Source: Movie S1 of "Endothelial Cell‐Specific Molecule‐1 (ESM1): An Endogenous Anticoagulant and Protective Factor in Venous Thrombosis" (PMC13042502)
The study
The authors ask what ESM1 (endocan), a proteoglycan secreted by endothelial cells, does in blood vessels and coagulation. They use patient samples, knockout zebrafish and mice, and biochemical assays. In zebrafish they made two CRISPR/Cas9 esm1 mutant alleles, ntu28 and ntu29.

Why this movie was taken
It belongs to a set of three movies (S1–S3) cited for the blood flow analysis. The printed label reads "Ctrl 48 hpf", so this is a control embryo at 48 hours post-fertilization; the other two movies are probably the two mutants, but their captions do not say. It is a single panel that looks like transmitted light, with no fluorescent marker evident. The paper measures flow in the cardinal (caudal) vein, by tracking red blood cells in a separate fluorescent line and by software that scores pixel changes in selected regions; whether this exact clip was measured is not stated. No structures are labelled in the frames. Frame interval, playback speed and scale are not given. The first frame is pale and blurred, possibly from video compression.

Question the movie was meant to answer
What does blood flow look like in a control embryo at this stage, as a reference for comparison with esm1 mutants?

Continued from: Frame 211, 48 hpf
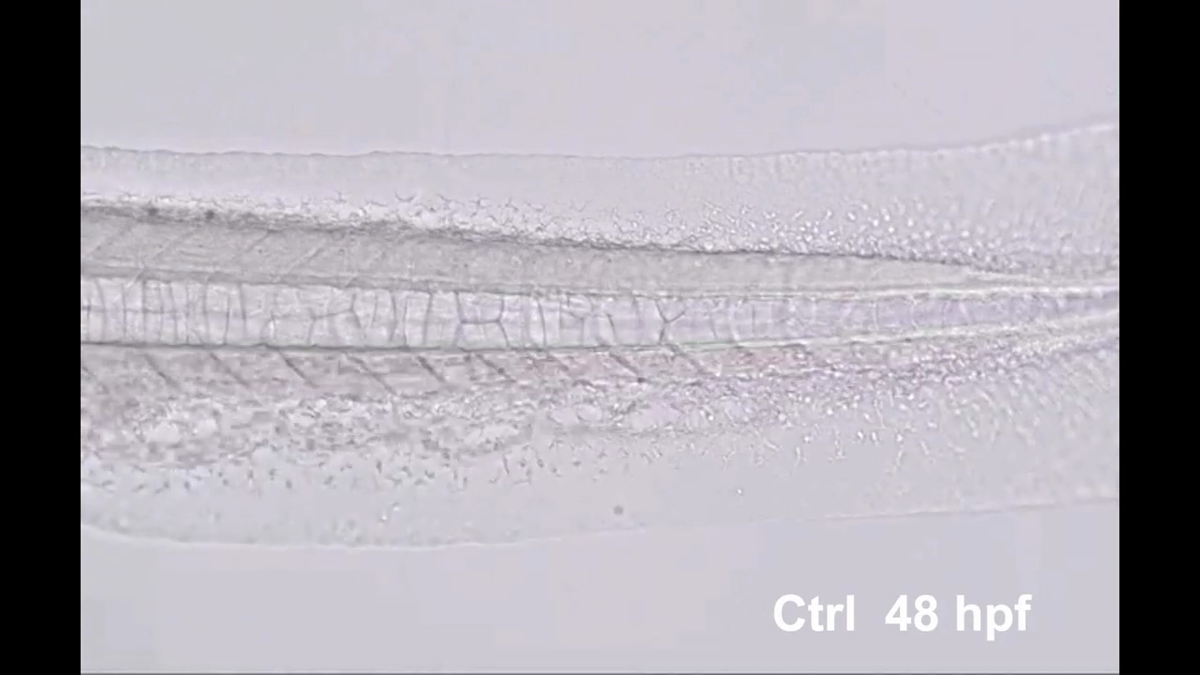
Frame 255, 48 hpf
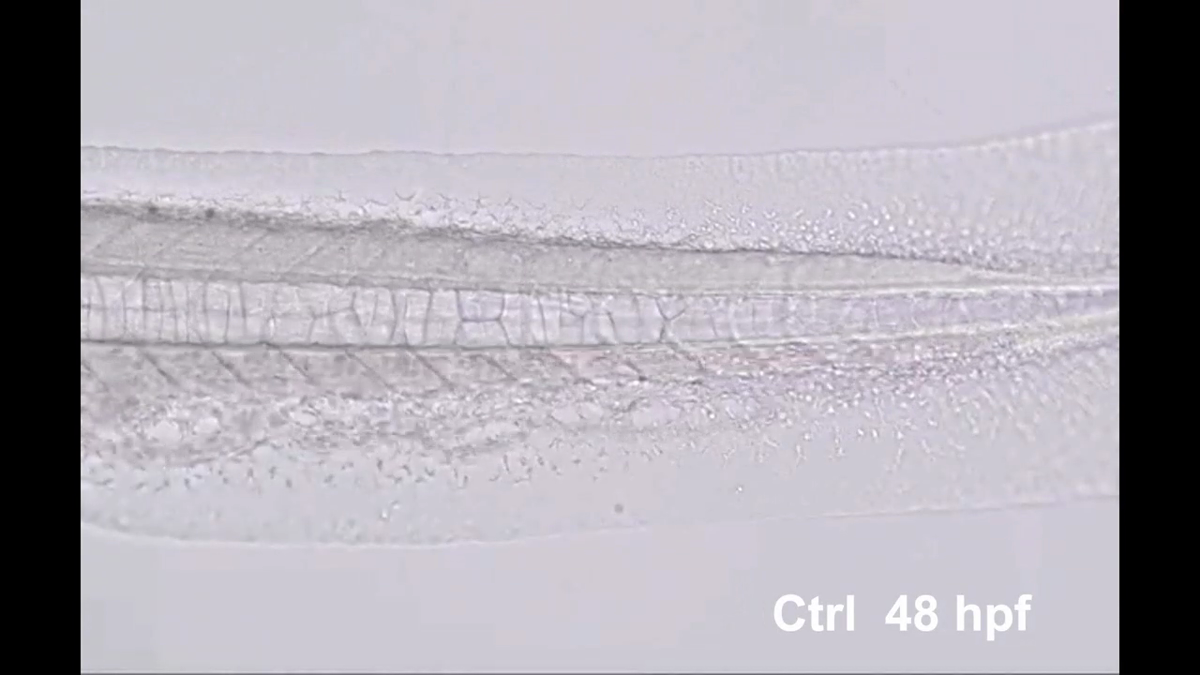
The embryo returns to place at once and trembles very slightly for about fifteen more frames, a little more toward the tail tip, while its blood flow carries on undisturbed. Arterial cells continue tailward through about three surges, and plexus and venous cells move trunkward, so whatever moved the embryo did not interrupt the circulation.

The return of dark spots between the myosepta is passing red cells, with part of the early change caused by that tremor. In the plexus, the soft curved lines along the ventral side of the clear areas follow the perfused channels. Trunkward, the main vein bends beneath the two largest clear areas, which no red cells cross.

The narrow side channel carries two red cells in close succession. The second travels much more slowly than the earlier singles did and has not reached the far end when the interval closes. Nothing stationary accumulates in the larger vessels.

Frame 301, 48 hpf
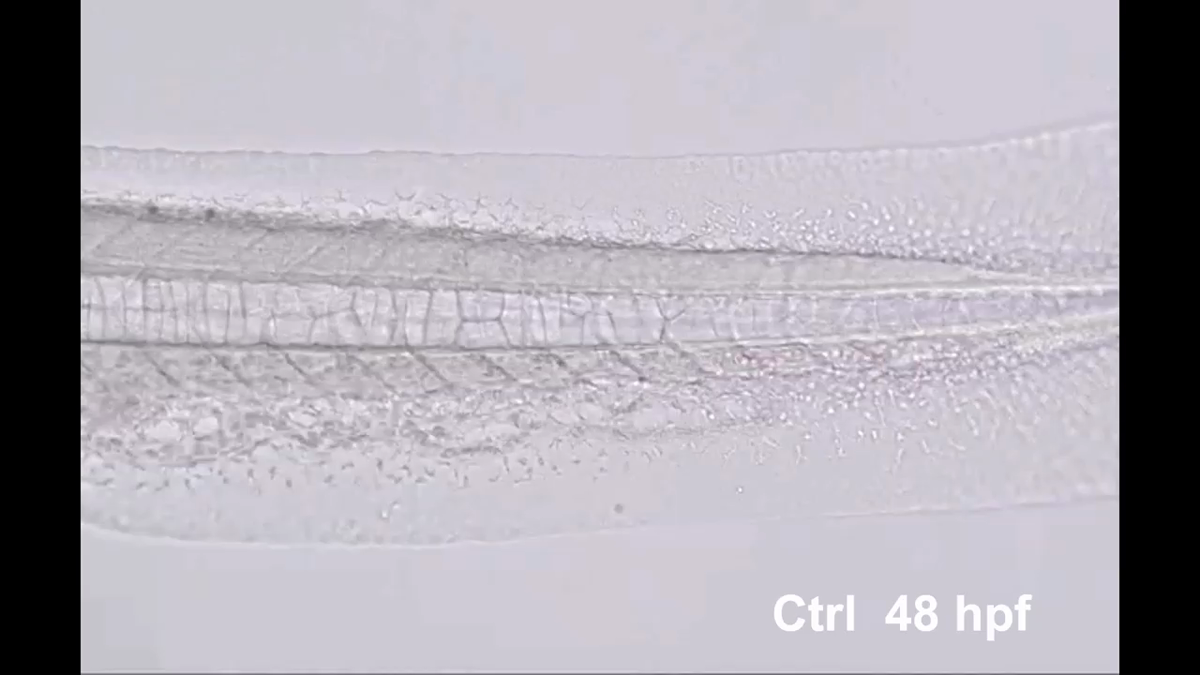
Circulation remains steady, with about three arterial surges, tailward flow beneath the notochord and trunkward return through the plexus. Some of the sharpening at the very end is video refresh, so the clearer dark spots there do not mean denser blood.

The narrow side channel shows how unevenly a small vessel is used. The slow red cell already in it halts near the trunkward end for much of the interval and then creeps out. A second cell waits at the tailward mouth for more than ten frames before going in. In so tight a passage, a cell probably has to deform or wait for a pressure difference between artery-fed and vein-side channels, although the cells' width cannot be measured here.

Tailward, the elongated clear profile lies between two perfused channels, so its ventral border is the edge of a channel carrying cells. Both stopped cells move again, so no mass has lodged.

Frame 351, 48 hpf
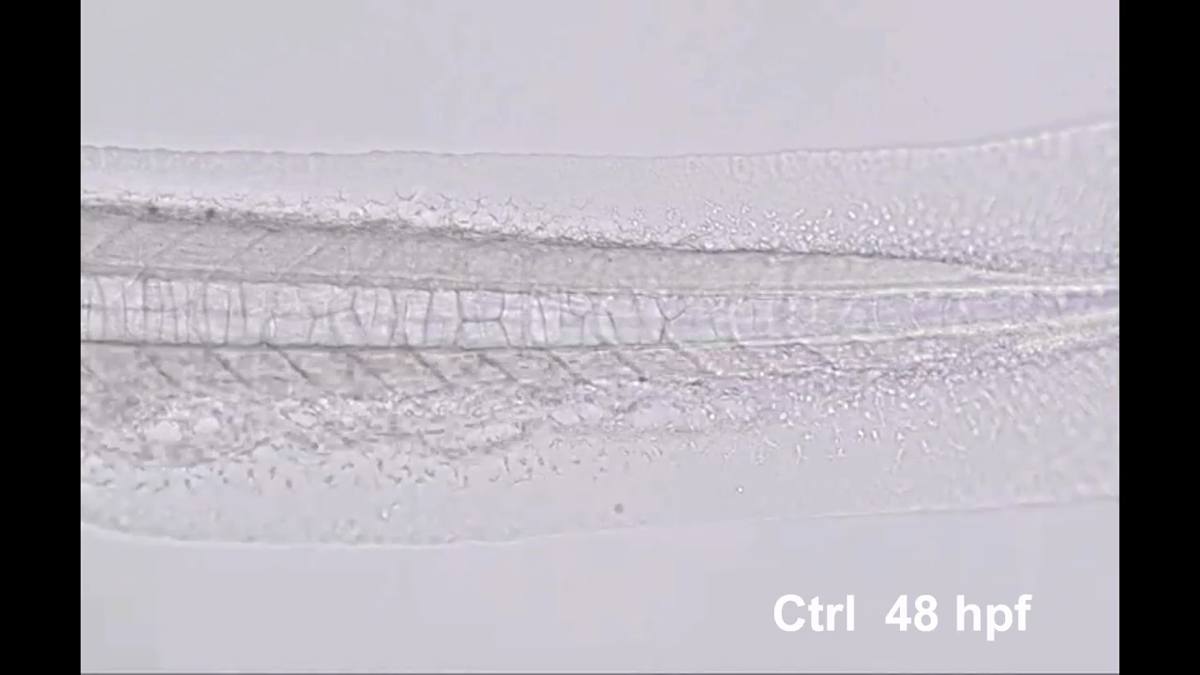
Blood keeps circulating, with about three arterial surges and no slowing. The smoother, streaked look between the myosepta does not mark sparser flow: the arterial pattern still travels tailward at its usual pace beneath it, and the amount of movement in artery and vein is unchanged. Muscle fibres overlying the artery, seen when compression smooths the cells, are the likeliest source of the streaks.

In the plexus, the soft curved lines around fixed clear areas are perfused channels, with cells moving trunkward in both branches around the middle one.

In the narrow side channel one red cell rests near the trunkward end while another waits at the entrance. The second then crosses most of the channel in about fifteen frames and joins the resting area. Stopping and release here seems to be ordinary capillary traffic in a healthy embryo, and no stationary mass appears in the wider vessels.

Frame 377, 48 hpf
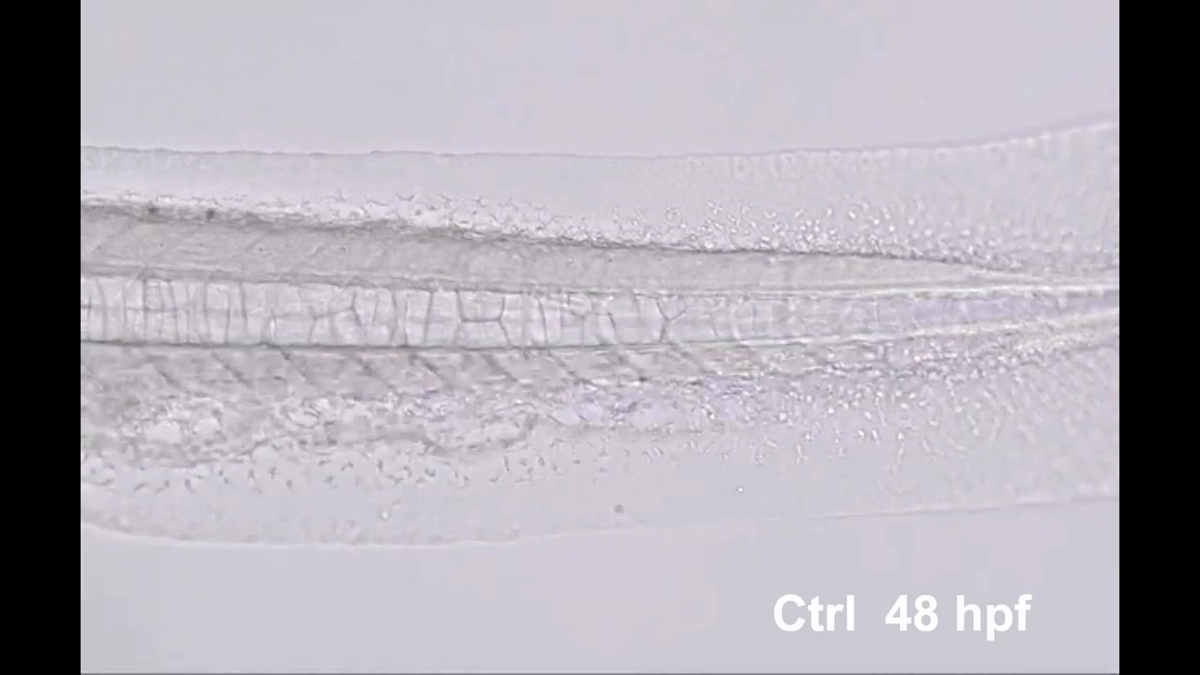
Circulation is unchanged, with red cells driven tailward in pulses and returning through the plexus. The smoother, streaked tissue between the myosepta fills with dark spots, then softens, while the arterial stream beneath it keeps its pace. These are changes in how clearly passing cells are shown and how they cluster, and the simultaneous softening of dorsal muscle marks compression.

Blood climbs dorsally in two neighbouring intersegmental vessels, seen as they cross the notochord. Upward flow from the artery makes them arterial in function, since in the zebrafish trunk some of these vessels remain arteries and others are converted to veins [PMC6294260].

In the narrow side channel, the red cell near the trunkward end stays for most of the interval and the next one enters at the close. Cells still pass around, and never through, the clear areas. No mass lodges in the main vessels.

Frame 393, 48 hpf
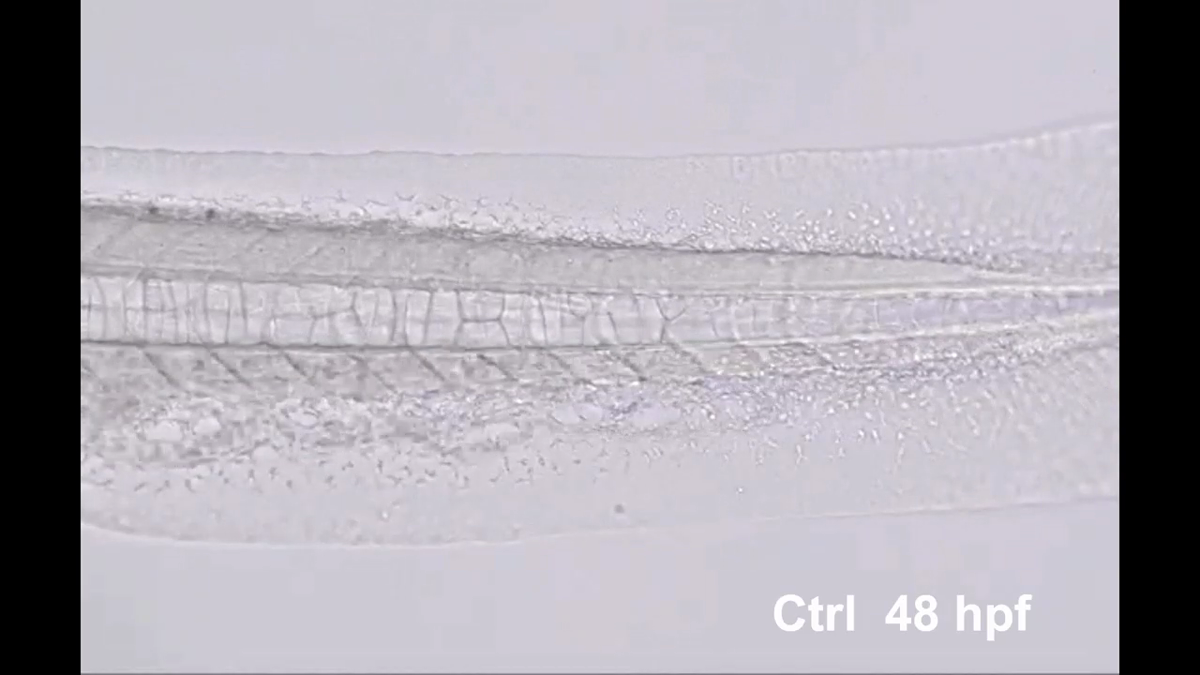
Blood runs tailward in the artery through about one surge, and cells return trunkward through both plexus channels around the middle clear area. The curved line there gives way to scattered grains because the cells in the ventral channel are less closely spaced, or less sharply shown, for a moment. Movement in that channel dips only slightly, so the channel has not closed and the clear area beside it is still a fixed island.

A single red cell crosses most of the narrow side channel without stopping. Its steady trunkward glide, alone in its path, is one of the clearest records of flow direction in this embryo, because here there is no crowd of similar cells to confuse it with.

The renewed dark spots beneath the notochord fit passing red cells together with recovered image detail. No stationary mass appears.

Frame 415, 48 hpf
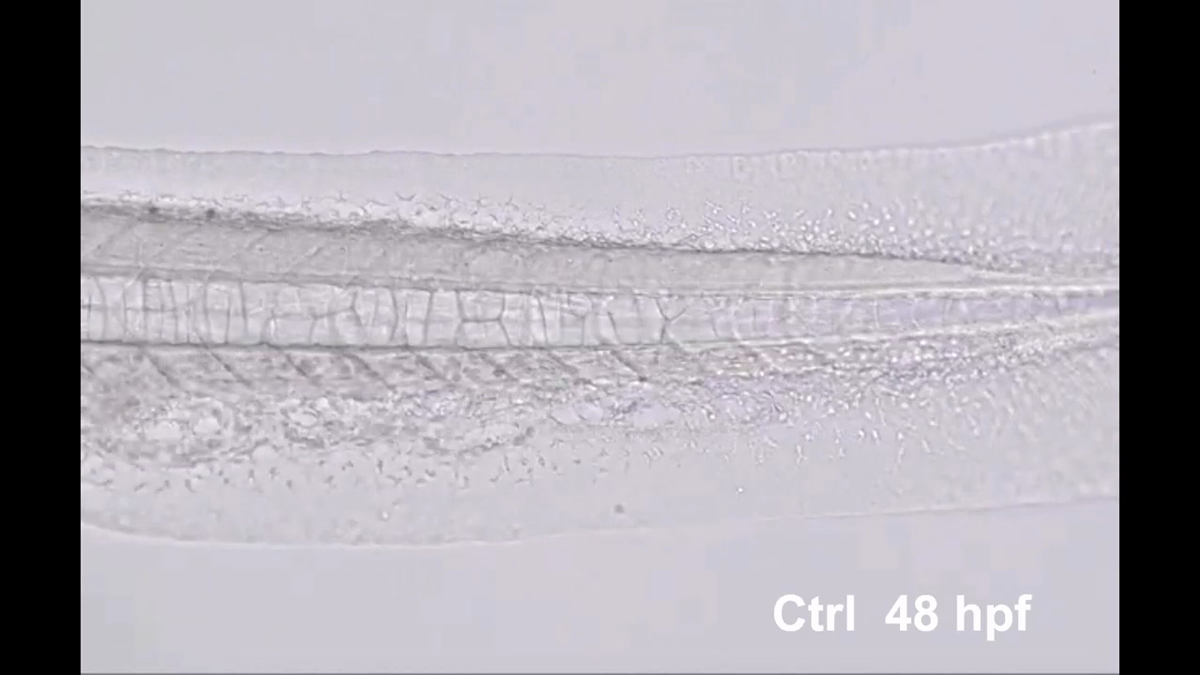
Blood keeps streaming through the artery at an unchanged pace, and red cells are not clearly packed more densely. Dark spots beneath the notochord look sharper at the end and hide some myosepta, but the tissue there is no darker overall, as more haemoglobin in the light path should make it. A passing cluster or better-kept image detail is enough to explain the spots.

In the plexus, cells move trunkward along both sides of the middle clear area, which regains its outline, and the curved lines around the trunkward clear areas trace the main vein and its borders.

The lone red cell in the narrow side channel reaches the trunkward end and another enters behind it. One to three beats of the heart usually separate such arrivals, so the channel carries a trickle beside the vein's continuous stream. No mass lodges in the main vessels.

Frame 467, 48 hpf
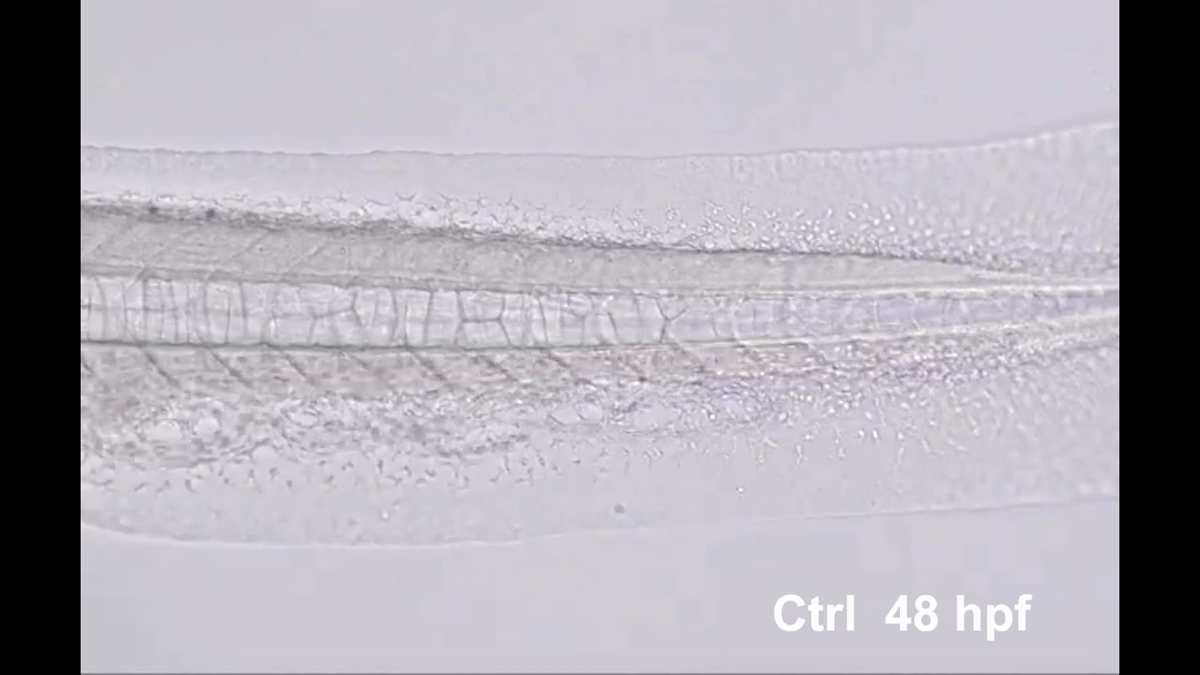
Circulation stays steady through three to four arterial surges, with tailward flow beneath the notochord and trunkward flow in the plexus and vein. The ventral myosepta overlying the artery are clearer again because the image of the passing cells has softened. A faint pinkish cast along the tailward artery may be haemoglobin, although tint has been unreliable here.

The narrow side channel gives the interval's main event. A red cell enters, stops partway along and stays for about three heartbeats. Two more cells come in behind it near the end and close up on it, making a short queue. Because the vein alongside keeps flowing, the local halt does not spread, and it is better explained by a cell wedged or lacking driving pressure in a small vessel than by clotting.

Red cells continue to skirt the largest clear areas, as they would tissue islands. In the wider vessels nothing stands still.

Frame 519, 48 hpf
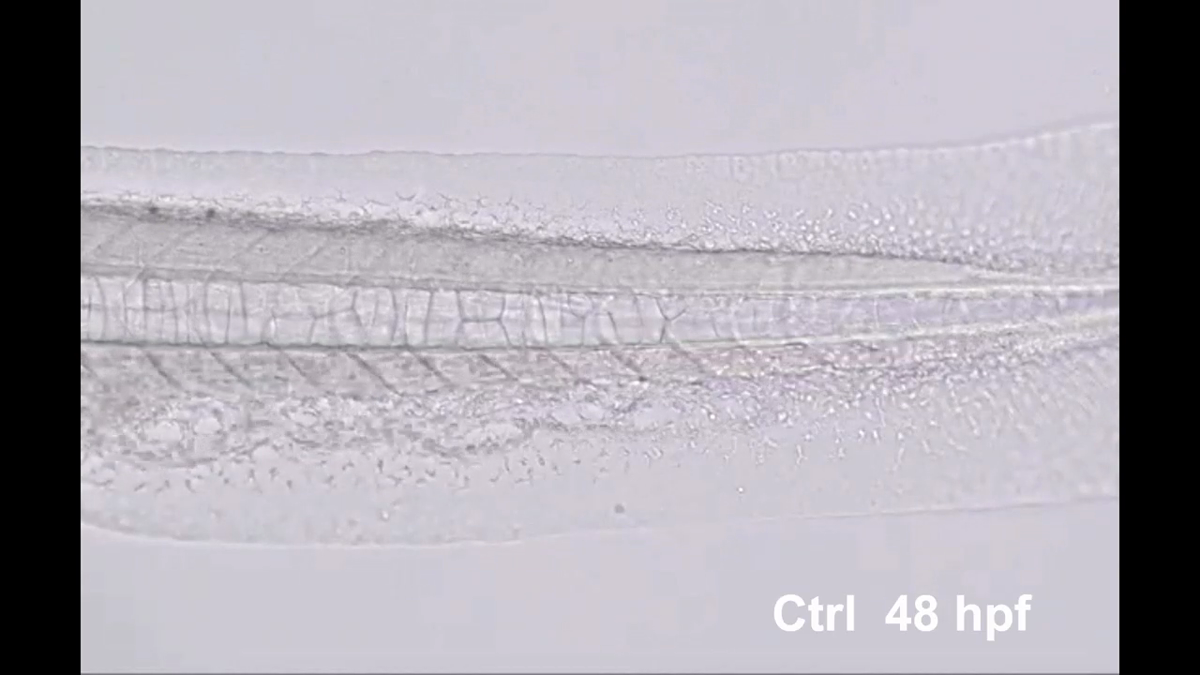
The queue in the narrow side channel loosens while the rest of the circulation carries on. The held-up red cells creep trunkward, and cells begin to leave by the end of the interval, while another enters behind. A stall that releases without any visible trigger argues against a clot, and a small shift in the pressure across the channel could be sufficient.

Arterial cells surge tailward three to four more times, and the vein and plexus return them trunkward. Two small dark specks at the dorsal margin, probably pigment cells, stay in place, so embryo movement does not account for the streaming grain. In the middle stretch, the soft curved line is again the channel ventral to the clear area with cells moving trunkward along it.

Blood also climbs in the intersegmental vessels over the notochord. Nothing lodges in the main loop, and this control has fully open large vessels.

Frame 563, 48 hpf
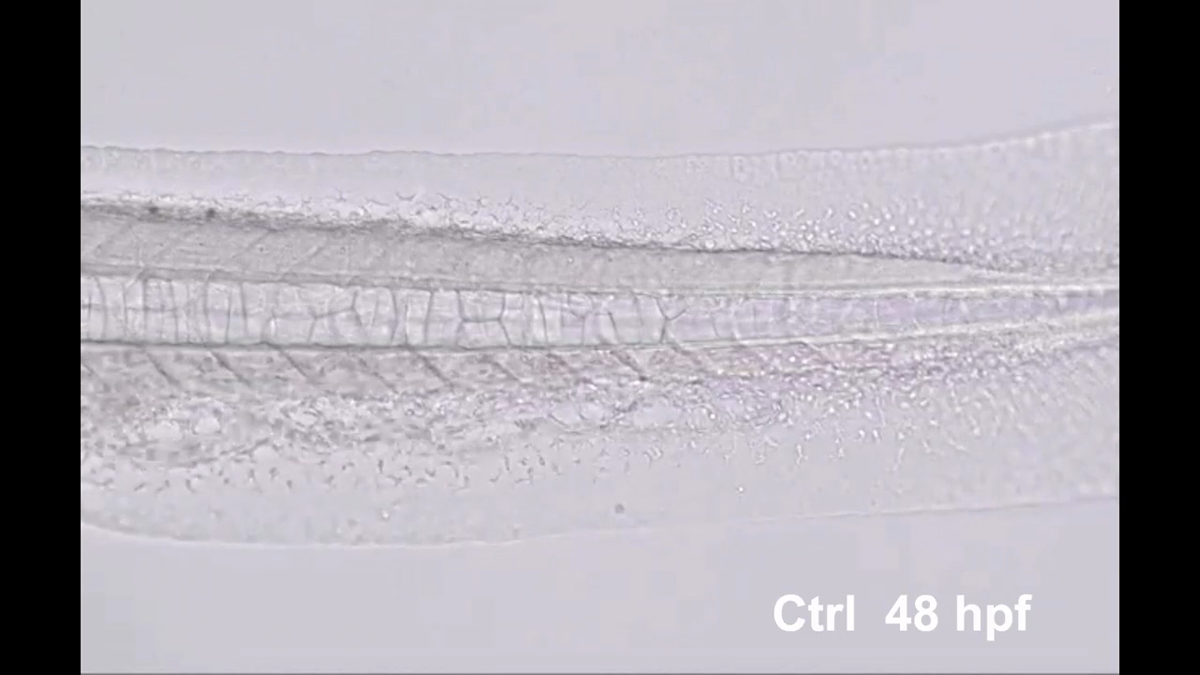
Circulation is steady through about three arterial surges. Red cells run tailward beneath the notochord and return trunkward through the plexus at the pace seen throughout, so the fading of one or two myosepta behind dark spots marks a passing crowd or local compression and no change in flow.

The narrow side channel clears its earlier cells into or toward the vein near the start. A new red cell then enters and crosses about half of it within ten to fifteen frames before slowing behind the narrow middle part. Several cells have now taken this path in single file, all trunkward, and arrivals have been somewhat more frequent than at the start of the movie. The channel may be opening slightly or simply receiving more cells by chance.

The large clear areas stay free of cells, and movement in the two branches around the middle one continues. No stationary mass appears.

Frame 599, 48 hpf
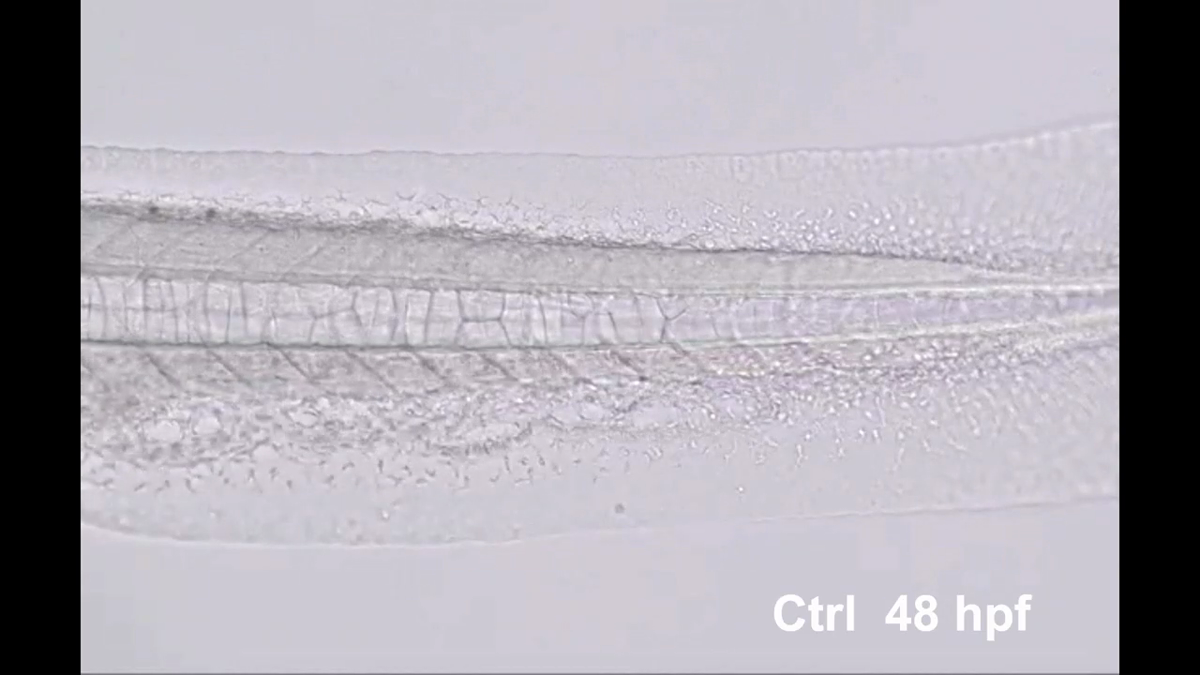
Blood keeps circulating at a steady pace, with two or three arterial surges. The finer grain beneath the notochord and the return of the faded myosepta come from passing cells and compression; the arterial stream is as fast as before. In the vein and plexus, red cells flow trunkward, and the curved dark line beside the middle clear area is again its ventral channel.

In the narrow side channel, the slowed red cell pauses about midway while another waits briefly at the entrance, then follows it along the channel. Both drift on trunkward. In this embryo the pauses occur only in this smallest passage and affect one or a few cells, and the stream in the vein next to it does not hesitate.

Blood ascends in two intersegmental vessels over the notochord. No mass forms at the tail's turn or in the plexus, so the main loop stays open.

